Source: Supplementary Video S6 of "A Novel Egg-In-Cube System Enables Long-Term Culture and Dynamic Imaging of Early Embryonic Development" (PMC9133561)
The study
The authors move the contents of a quail egg into a small transparent cube, so the embryo stays on its own yolk, and test whether it can be cultured and imaged there.

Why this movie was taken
To follow a marked group of putative hypoblast cells (lower layer of the early embryo). The embryo is Tg(hUbC:H2B-Cerulean-2A-Dendra2), stage HH2 (about 10 h of incubation), otherwise unmanipulated. Dendra2 is a green protein that turns red under 405 nm light; an arc-shaped region in the anterior part of the embryo was converted before filming. The single panel shows one colour, red, taken to be converted Dendra2. Confocal projections (20x, tiled, 24 slices of 6 µm), dorsal side. Figure legend: every 10 min, inverted microscope; supplementary legend: every 8 min, upright. The printed clock runs from 0:00:00 to 4:20:00, read as h:min:s. Scale bar 150 µm. The white arrowhead is not explained in the text available, and orientation is not labelled.

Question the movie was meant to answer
What happens to the position and arrangement of the photoconverted cells over time?

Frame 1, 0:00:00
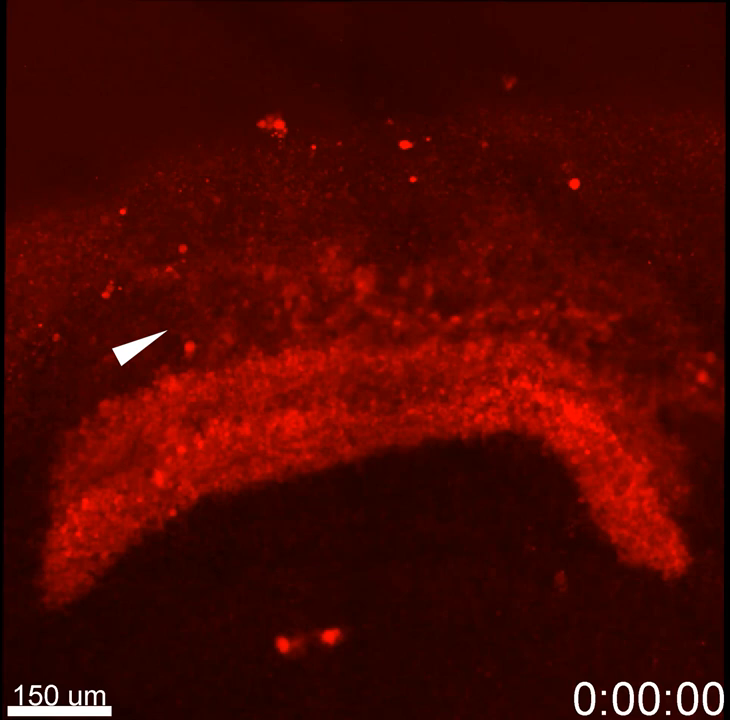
The early quail embryo at HH2 is a disc with two main layers lying on yolk. The upper epiblast will form the embryo proper. Beneath it, the hypoblast forms a looser sheet of yolk-rich cells, which in the chick secretes inhibitors such as Cerberus that help restrict where the primitive streak forms. As the streak begins posteriorly, work in chick shows endoblast spreading forward from the posterior margin and the hypoblast being displaced toward the anterior germinal crescent, while the epiblast undergoes its own large-scale flows. Converted Dendra2, separated from H2B by the 2A peptide and so probably filling whole cells, marks a starting population whose displacement, spreading or dispersal can now be followed.

At the start, the marked cells form a dense, continuous arc almost 1 mm across, with a sharp concave border against unconverted tissue. The convex side, probably anterior, grades into a fainter mesh of patches and rounded bodies; these may be weakly converted lower-layer cells or autofluorescent yolky cells. The arc itself contains two brighter strips separated by a dimmer one. Because 405 nm light can convert both layers and the projection merges them, the arc may include epiblast as well as hypoblast. No movement can be judged yet.

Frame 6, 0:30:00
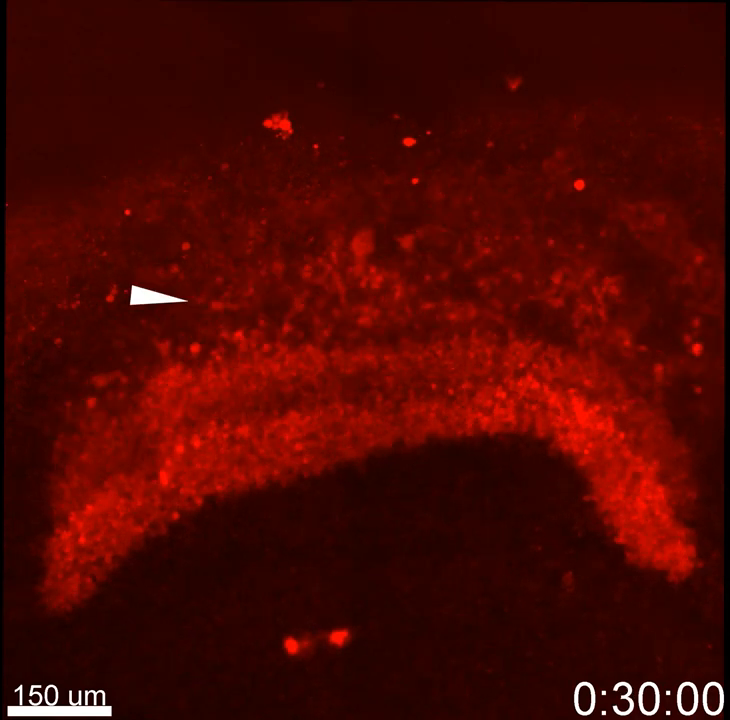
The marked population is separating into two behaviours: a loose lower-layer-like mesh advances outward, probably anteriorly, while the dense arc stays nearly in place. One distinct cluster in the mesh travels about 50 µm in 30 min (just under 2 µm/min) at a fairly steady pace, and labelled patches now reach farther ahead across much of the front. The arc's concave border shows only a slight shift shared with the rest of the field, so whole-embryo drift cannot explain this advance. A bright body near the arc also stays put as the mesh moves past it, which suggests different layers.

The convex edge is becoming ragged, with small patches appearing just beyond it, as if lower-layer cells were sliding out from under a stationary sheet. The mesh is probably hypoblast, moving by crawling or by being pushed from behind; the arc left behind may be largely converted epiblast. This collective displacement makes stationary yolk autofluorescence an unlikely source for most of the mesh. The arrowhead is repositioned outward, apparently following the front.

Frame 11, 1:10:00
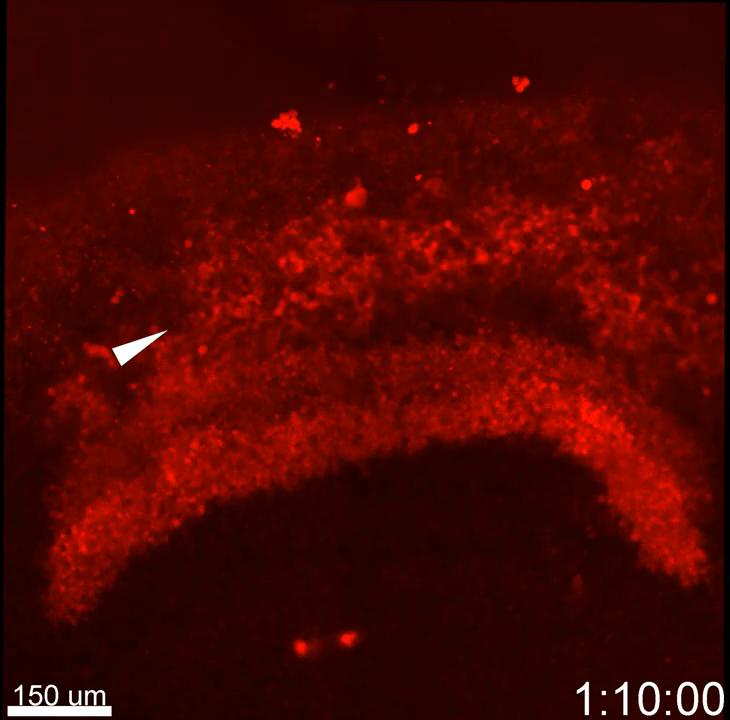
The loose labelled population is moving away from the dense arc as a connected sheet rather than scattering. Over 40 min the mesh itself advances at about 1.5 µm/min. The distinct bright body travels a little faster, about 70 µm, and has come from among the mesh to its front edge, while the arc's concave border and most isolated bright bodies share only a small drift. The mesh's trailing side has moved outward too, opening a dim gap up to roughly 80-90 µm wide ahead of the arc's middle; toward one flank the two remain connected or overlapping.

The arc's outer strip has dimmed more than its inner strip, as expected if converted hypoblast has slid from beneath converted epiblast, although depth and scattering also affect brightness. A moving rear edge favours translation over simple spreading. Unconverted lower-layer cells, perhaps endoblast as in chick, may be filling the gap and pushing, but with only converted Dendra2 shown they cannot be told from empty space. The arrowhead now points near the mesh's rear, so it does not simply follow the front.

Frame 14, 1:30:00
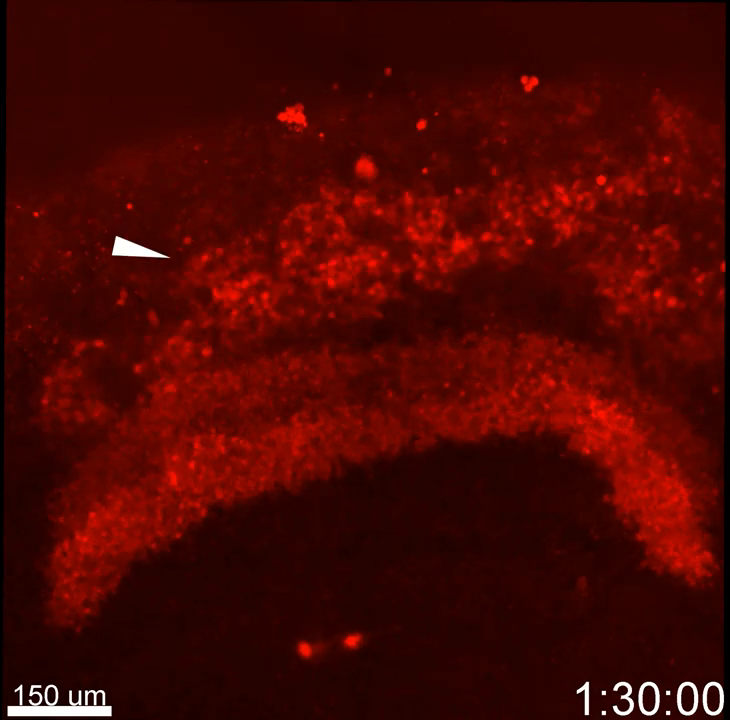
The presumed hypoblast sheet keeps sliding outward past the stationary arc, loosening internally while staying linked. Its mesh moves at about 1.5 µm/min, with little slowing so far. The large bright body that began among the mesh now lies just ahead of its front and covers about 40 µm in 20 min, close to 2 µm/min, so it is outrunning the sheet rather than simply being carried by it. It may be a loose cell or cell clump moving over the lower layer. Most bright bodies beyond it and the arc's concave border show little more than shared drift, so they sit on something that is not moving with the sheet.

The unlabelled gap has widened to roughly 100 µm ahead of the arc's middle and reaches farther toward the flank nearer the arrowhead, where the mesh still trails back to the arc. The patch on the opposite flank moves obliquely outward, so the sheet may be fanning out. Openings between its clusters are clearer, perhaps through stretching or intermixing with unconverted cells; converted Dendra2 alone cannot separate these. The arc's steady shape still fits a separate layer, probably epiblast.

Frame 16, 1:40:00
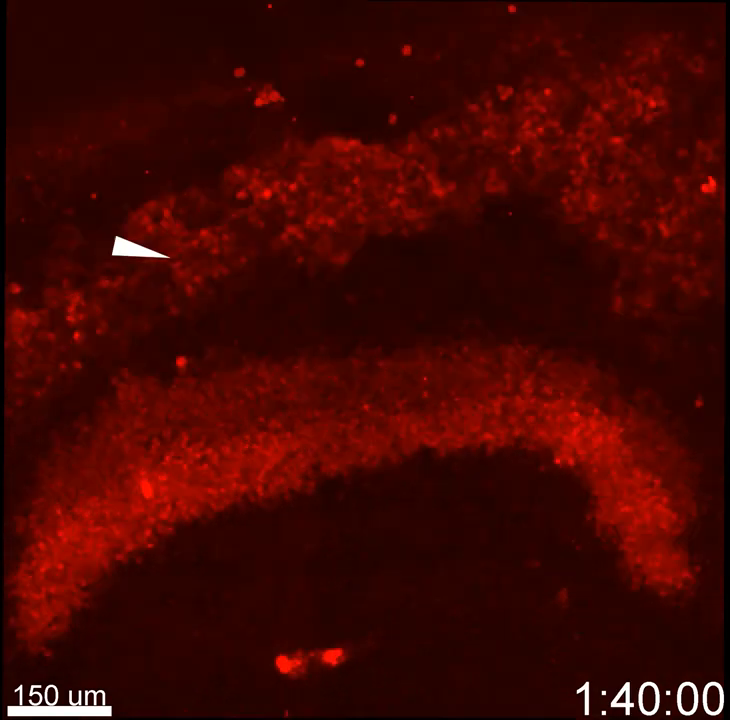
The presumed hypoblast sheet has now come clear of the dense arc along almost its whole length, including the flank near the arrowhead, where it previously trailed back. The unlabelled gap ahead of the arc's middle has roughly doubled, from about 100 to nearly 200 µm, and both edges of the sheet moved outward, so this is still translation rather than spreading. The clusters keep their network, with dark openings between them.

Taken at face value, the sheet gained about 90-120 µm on the arc in 10 min, some six times its steady pace until now. Other tissue jumped too. The arc and the two bodies on its concave side shifted together by about 35 µm, far beyond their usual drift, and a cluster ahead of the sheet that had hardly moved gained about 50 µm on the arc. The haze ahead of the sheet drops as well. A break in the recording with refocusing and a small field shift is therefore much likelier than real acceleration; at the earlier pace this distance would take about an hour.

The arc's largely preserved shape again fits converted epiblast beneath which the hypoblast slid, although its arrowhead-side tip extends slightly farther than the shared shift.

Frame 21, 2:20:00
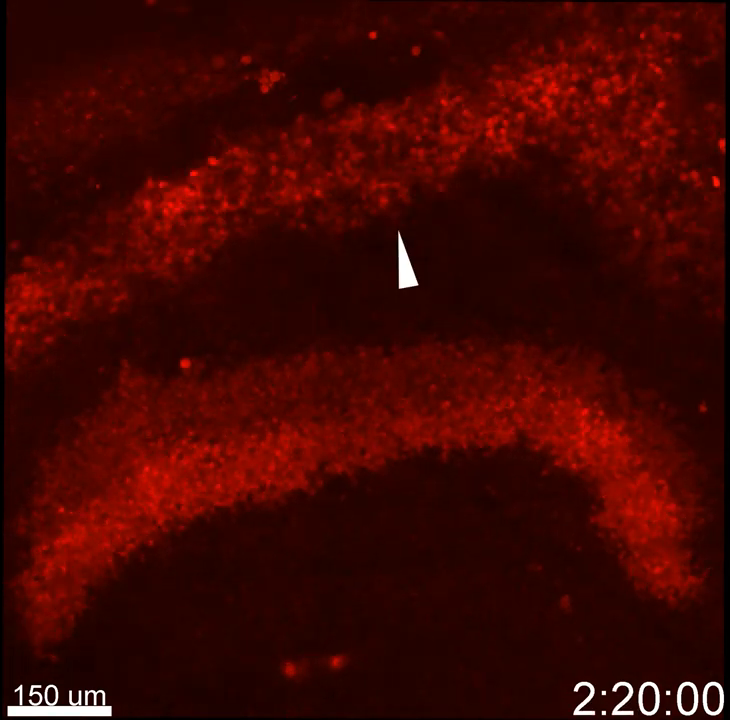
The presumed hypoblast sheet keeps moving away from the arc, only modestly slower than before, and forms a more even band. Its rear edge, now marked by the arrowhead, advances about 30-60 µm in 40 min, or roughly 1.2 µm/min, against about 1.5 µm/min for the mesh up to 1:30. The return to a similar pace makes the jump before 1:40 more likely a recording discontinuity than a sustained acceleration.

The ragged clusters now form a finer, more continuous mesh with smaller openings. Its cells may be packing together as tissue ahead, perhaps the germ wall or area opaca margin, resists them. However, the granular tissue ahead brightens a little too, so a change in focus could also sharpen and brighten the texture. A cell cluster and one bright body just ahead of the front shift outward, by about 25 and 40 µm, while a neighbouring body does not advance. Some of that tissue may be carried or pushed along, and some evidently is not.

The dense arc keeps its shape and position, still fitting a separate epiblast layer.

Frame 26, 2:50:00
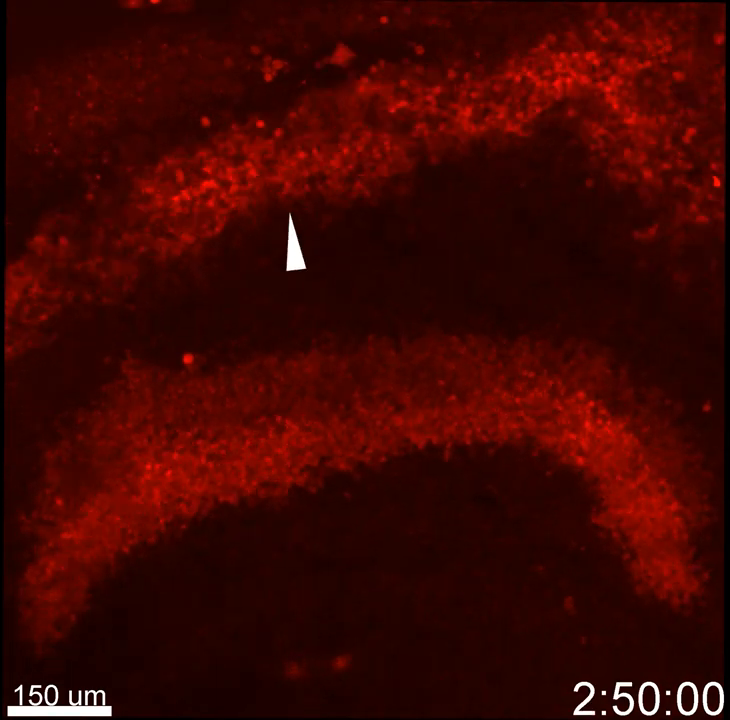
The presumed hypoblast sheet keeps sliding away from the arc as a connected band, at the slower pace seen since 1:40. Ahead of the arc's middle its rear edge advances about 30-35 µm in 30 min, and somewhat more toward the right flank, where the edge now forms a sharper notch. The unlabelled gap widens to roughly 230-300 µm. The front moves a similar distance and the band's width hardly changes, so translation still dominates, with little support for the continued packing I suggested earlier.

Two bodies move faster, covering roughly 55-60 µm. One leaves the sheet's front edge, and the other, already ahead, becomes larger and more angular as it passes a slower cell cluster. They may be loose or yolk-rich cells at another depth, moving over or under their neighbours, so not everything ahead of the sheet is being pushed equally.

The arc barely moves, again fitting a separate epiblast layer. The arrowhead now marks another part of the rear edge, so its shift does not measure cell movement.

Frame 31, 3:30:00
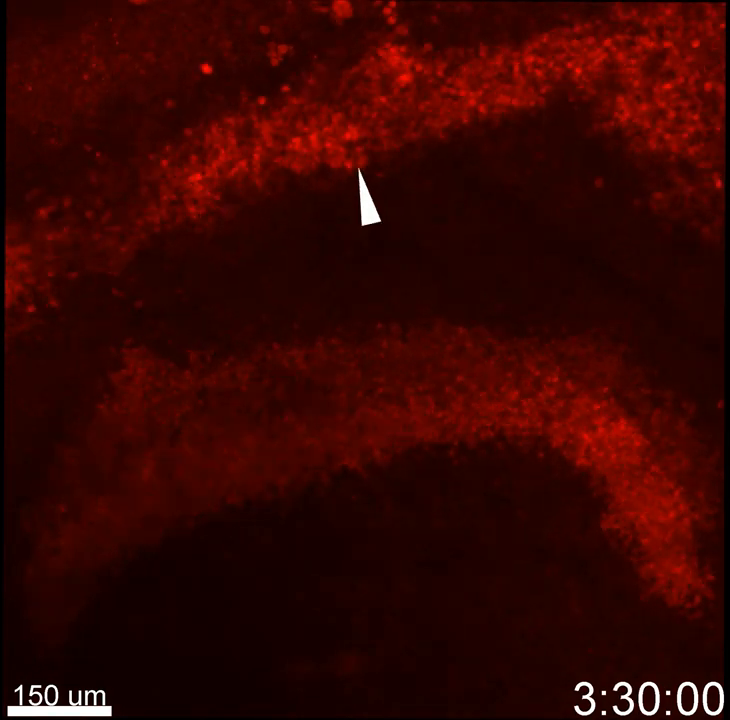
The presumed hypoblast band keeps moving away from the arc as a connected sheet, at a slightly slower and fairly even pace. Over 40 min most of its rear edge gains roughly 30-40 µm, a little under 1 µm/min. The notch toward the right flank advances too, by about 25-40 µm, and its trailing side closes up faster, so the edge there becomes smoother in its approach. The band narrows slightly near the arrowhead, so its rear cells may be closing up on slower cells ahead.

The fast body that left the front and the angular body farther ahead cover about 65-80 µm, close to 2 µm/min, while the neighbouring cluster moves only about 25 µm. This persistent difference supports loose cells travelling at another depth. Primordial germ cells are one candidate, because in birds they travel with the hypoblast to the anterior germinal crescent (PMC6447691), but nothing here identifies them.

The arc's left flank loses about half its signal and blurs, and a body on its outer edge fades in place. The borders hold, the right flank stays bright and the granular tissue ahead of the band brightens, so tissue tilting through the focal range is likelier than cell departure or uniform bleaching.

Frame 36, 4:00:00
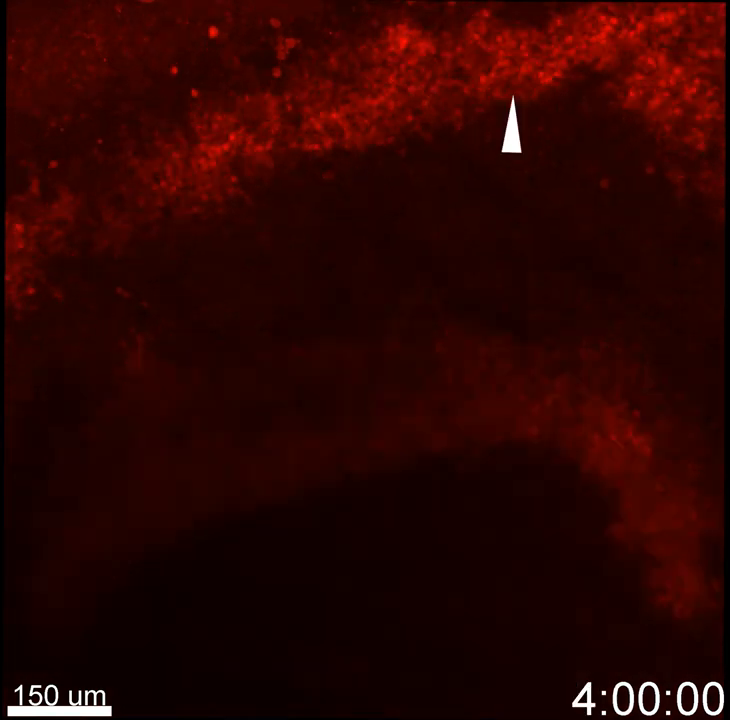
The presumed hypoblast is still sliding away from the arc as a linked sheet, with texture inside the band advancing about 30 µm in 30 min. Its rear edge is less even. It gains about 20-35 µm from the left flank to the middle but only about 5-15 µm between the middle and the notch, while the notch itself advances about 25 µm and shifts toward the right flank. A small labelled patch is left just behind the middle, so a few cells may be lagging or detaching. A loose body ahead of the front covers roughly 50 µm, faster than the sheet.

Between 3:50 and 4:00 the arc fades sharply and loses its cellular texture, yet its concave border keeps its position and the sheet stays bright and crisp. The unconverted tissue on the arc's concave side darkens at the same time, so the loss affects that whole side of the field and not just the marked arc. This is too abrupt and regional for cell departure, Dendra2 turnover or bleaching; that side of the embryo has probably tilted or sunk out of the focal range. Small bodies beside the faded left flank remain sharp, so they may lie at another depth, but the fading does not tell which layer the arc belongs to.

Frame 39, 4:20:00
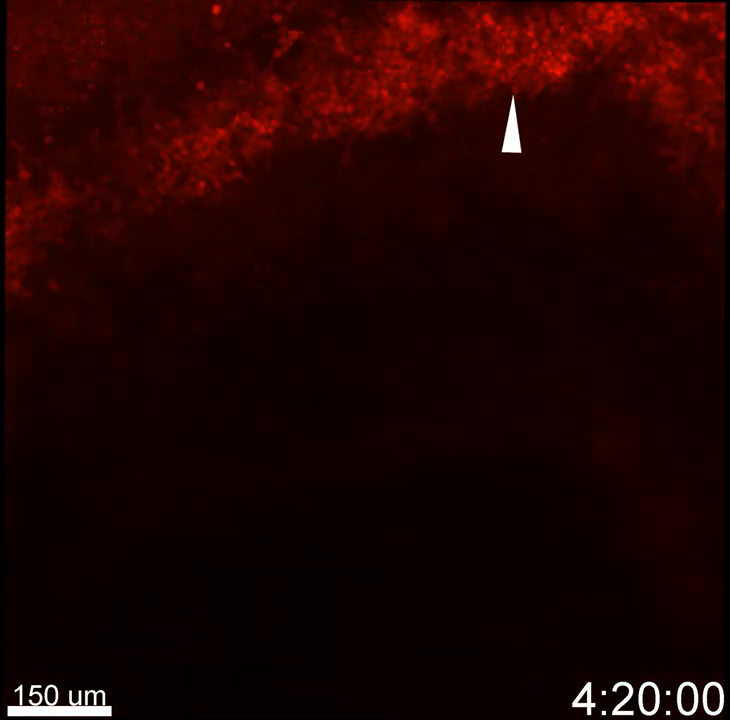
The presumed hypoblast is still sliding outward as a linked sheet, at a little under 1 µm/min. Over 20 min its rear edge gains about 15-20 µm at the middle and left flank, but only a few micrometres near the arrowhead and little at the notch. Part of its front is leaving the field, so its width there can no longer be judged. One loose body ahead moves about 30 µm, while the slower cluster covers only about 12 µm.

The arc is now almost undetectable, and the small bodies behind the sheet, including the possible lagging patch, have vanished too. The sheet's right-flank rear is also dimmer, while the tissue ahead of the sheet keeps its brightness. The loss thus advances from the arc side, as if the embryo tilts or sinks out of focus there. The case for two layers therefore rests on their different motion. The movie supports collective displacement with rearrangement, but cannot confirm layer identity or the driving force.

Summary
The early quail embryo has an epiblast that will form the body and a lower hypoblast that, in chick, is displaced anteriorly to the germinal crescent (PMC1852305), as endoblast expands behind it. Here, converted Dendra2 marks two populations that part company. At 0:00 they overlap as a dense arc with a faint mesh ahead. By 1:10 the mesh, probably hypoblast, has slid outward at about 1.5 µm/min, opening an unlabelled gap, while the arc, probably converted epiblast, nearly holds its place. Between 1:30 and 1:40 the sheet, arc and tissue ahead all jump, most likely a recording discontinuity. By 2:20 the mesh forms a continuous band, clear of the arc. It slows gradually, from about 1.2 µm/min to a little under 1 µm/min, and by 3:30 the gap ahead of the arc's middle is about 230-310 µm. The arc's left flank fades first, and the rest follows after 3:50 together with unconverted tissue on that side, probably by leaving focus. The band remains visible and linked to 4:20. Pushing from behind, crawling and pulling all remain possible drivers.

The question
The movie answers clearly for position and partly for arrangement. The presumed hypoblast cells move together toward the arc's convex side, probably anterior. Against the nearly stationary arc, 0:00, 1:10, 2:20 and 3:30 exclude whole-field drift. The cells change from a patchy mesh (1:10) to a finer, connected curved band (2:20 onward) without dispersing widely, though single-cell neighbour exchange cannot be followed. Speeds hold within each side of the 1:30-1:40 jump, but total distance against the clock does not. At 4:20 the arc reference is lost and part of the front is leaving the field, so late distances and width are less reliable. Layer identity is inferred from motion, and neither orientation nor the driving force is shown.

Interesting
1. The band keeps a fairly sharp rear edge and leaves few visible labelled cells behind. This could mean strong cohesion, or a boundary with incoming endoblast. I am fairly sure of the edge, unsure of its cause. Imaging unconverted Dendra2 and H2B-Cerulean alongside, with optical sections, would show whether cells fill the gap; ablating tissue behind or ahead would test pushing against pulling.

2. The arc lengthens from tip to tip by roughly 40 µm, about 5%, by 1:40, partly during the jump, and shows no clear further growth by 2:50. Lateral epiblast may be flowing posteriorly, as in chick polonaise movements. Confidence is low, because tilt or remounting could mimic this. Tracking epiblast nuclei in three dimensions would test it.

3. Some bodies move at about 2 µm/min, faster than the sheet. One passes from the mesh to ahead of its front by 1:30, and others pass a slower cluster after 2:20 while the sheet slows. They may be loose, yolk-rich cells or primordial germ cells, which in birds accompany the hypoblast to the germinal crescent and move actively there (PMC6447691). I am fairly sure of the speed difference, not of identity. Depth-resolved tracking with a germ-cell marker and a yolk-lipid label would help.

